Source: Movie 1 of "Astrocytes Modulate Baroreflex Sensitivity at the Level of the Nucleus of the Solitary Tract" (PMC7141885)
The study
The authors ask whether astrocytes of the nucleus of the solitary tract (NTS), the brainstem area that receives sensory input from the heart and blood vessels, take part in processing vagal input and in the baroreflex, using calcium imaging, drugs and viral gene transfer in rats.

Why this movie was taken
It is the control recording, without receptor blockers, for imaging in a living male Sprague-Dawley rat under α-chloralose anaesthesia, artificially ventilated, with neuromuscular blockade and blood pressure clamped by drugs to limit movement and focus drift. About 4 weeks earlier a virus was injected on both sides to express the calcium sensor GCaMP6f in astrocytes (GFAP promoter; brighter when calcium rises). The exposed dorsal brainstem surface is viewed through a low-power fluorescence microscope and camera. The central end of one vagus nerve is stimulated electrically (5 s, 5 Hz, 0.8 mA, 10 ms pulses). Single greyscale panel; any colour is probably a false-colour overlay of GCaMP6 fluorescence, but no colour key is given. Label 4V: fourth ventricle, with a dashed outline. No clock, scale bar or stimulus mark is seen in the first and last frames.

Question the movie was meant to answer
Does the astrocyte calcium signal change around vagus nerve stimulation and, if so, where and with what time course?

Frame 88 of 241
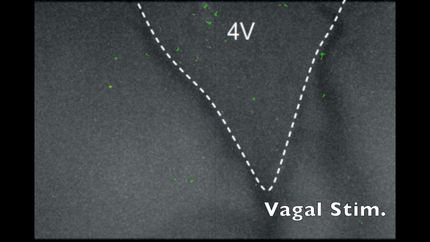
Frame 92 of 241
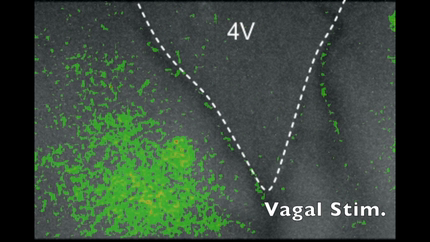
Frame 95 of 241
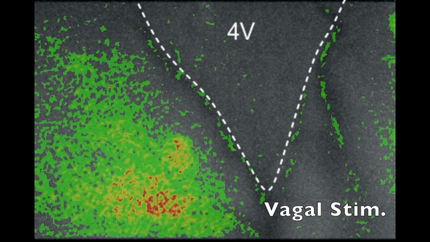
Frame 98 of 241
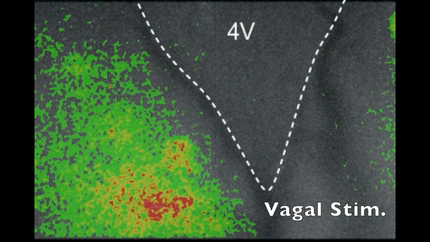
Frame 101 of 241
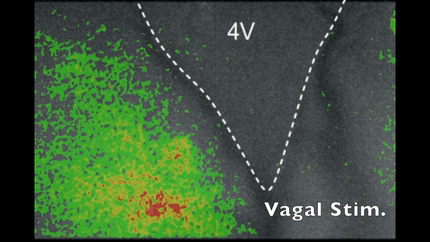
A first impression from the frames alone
Large one-sided, multifocal astrocyte calcium transient, with foci that stay in place while it rises and falls. Seen: the tissue is quiet to frame 88, signal covers much of one side by frame 92, is strongest around frame 98, and shrinks in place to scattered points by frame 119. The opposite NTS region shows only specks and edge signals. Established: each vagus projects mainly to its own side, and glutamate and other transmitters can raise astrocyte calcium. Inference: vagal terminals drive many astrocytes in parallel and the cells then recover locally. Sampling is too coarse to exclude a fast wave, and the stimulated side is not marked.

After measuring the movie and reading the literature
Vagus stimulation lights up same-side brainstem astrocytes
In one recording from one rat, stimulating a vagus nerve made calcium-reporting astrocyte fluorescence rise and fall almost together over one side of the brainstem, with spots that kept their places during that response; the paper already shows this and says the nerve stimulated was on the same side.

Stimulating a vagus nerve was followed by a large, brief calcium signal in astrocytes of the nucleus of the solitary tract (NTS), mainly on one side. This rests on one stimulation in one rat. The tests that would fix its cause (stimulating the other nerve, an expression map of this animal, raw data) are not available.

What the first reader saw is there. Coloured signal on the left is near zero at frame 86, sparse at 89, widespread by 92, greatest at 98-101 and almost gone by 119. At frame 98 it covers 89% of a left box and 5% of a right box. The map keeps its shape, correlating at 0.95 or more with frame 98 from 95 to 107, although the medial patch wanders as it fades.

Three measurements narrow the claim. First, the spots are weaker evidence for real subregions than they look: once background brightness is allowed for, only the core of the four stands out, and only the core area is high in Movie 2, after ketanserin. The drug and the display threshold make that an unfair test, but the spots are not shown to repeat. Second, 'one-sided' should read 'mainly one-sided': a faint strip at the far right follows the left time course at r = 0.91, whereas the line along the groove looks like movement. Scattered light could give the same strip. Third, the grey picture is a single still shared by both movies, so focus and drift cannot be checked.

The main asymmetry survives its control: at equal brightness the left is coloured about ten times as often as the right. There is no consistent wave: later onset far from the core disappears once peak height is held constant, though a wave faster than one sample cannot be excluded.

The mechanism comes from the paper, not the movie. AMPA receptor blockade abolished the response and 5-HT2A blockade about halved it. Because AMPA blockade also silences second-order neurons, terminals driving 'many astrocytes in parallel' remains inference.

The paper already contains the finding. Figure 1D appears to show this field and peak map, Figure 1E plots four regions rising nearly together, and its legend says the ipsilateral vagus was stimulated, settling the side the reader thought unmarked. Figure 4D's control map shows weaker signal across the midline. Nearest earlier work is the slice study described in PMC7378570. Same-side dominance with a smaller opposite-side projection agrees with tracing and MRI. The result is sound but ordinary.

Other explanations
1. Expression, light and focus shape the map. For: on the left, peak follows background brightness (rho 0.81); 3 of 4 spots only 1.0-1.4 SD above the brightness fit; no bilateral expression map of this rat. Against: at equal brightness the left responds about ten times more; the core is 3.8 SD above. Contributor to the spots about 60%; sole cause of one-sidedness about 8%.
2. Movement or focus shift. For: groove and ventricle-edge lines at frames 92-97, and at 86 in Movie 2; authors describe focal drift before clamping pressure; in Fig. 4D a contour line survives CNQX; the still background hides drift. Against: the main signal outlasts the lines and CNQX abolishes the averaged response. Explains the edge lines about 80%, the main response under 3%.
3. Wave from the core. For: raw onset-distance rho 0.40-0.49. Against: 0.04 after allowing for peak height, with mixed signs within bands. About 5%; a wave faster than one sample stays possible.
4. Weak opposite-side response. For: the right strip tracks the left (r 0.91, 0.89); Fig. 4D control has weaker signal across the midline; vagal tracing finds smaller opposite-side input. Against: at the frame edge, beside bright tissue, and scattered light would also track the left. About 40%.
5. Blood-flow or flavin signal: about 3% given about 1 dF/F0.

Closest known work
PMC7141885 (source, opened): nearest; same event, plotted in Fig. 1D,E. Left as new: only my onset, brightness and right-strip measurements on its movie, none strong enough for a new claim.
PMC7378570 (review, opened): describes McDougal et al. 2011, solitary tract stimulation raising astrocyte calcium through AMPA receptors in rat slices; same mechanism, but in slices and with no side-to-side map described in the passages read. The 2011 paper was not found by search and not opened.
PMC10540305 (opened): manganese MRI in rats, same-side NTS signal stronger than opposite; not astrocytes.
PMC7294455 (opened): mouse vagal tracing, mainly same-side with smaller opposite-side terminals; anatomy only.
PMC12858143 (abstract only): glutamate-induced calcium responses in mouse NTS astrocytes.

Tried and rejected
Wave from the core: onset-distance link disappears with peak height held constant (0.04). Brightness alone as cause of one-sidedness: rejected by matched comparison, though few right-side pixels are bright. Foci as a repeatable map: not supported, 1 of 4 high in Movie 2. Whole right side as movement only: not supported, the strip tracks the left at r 0.91. Grey background as a drift check: unusable, one still image. Colour decoding gives a relative index, not calibrated dF/F0; values below threshold are hidden.

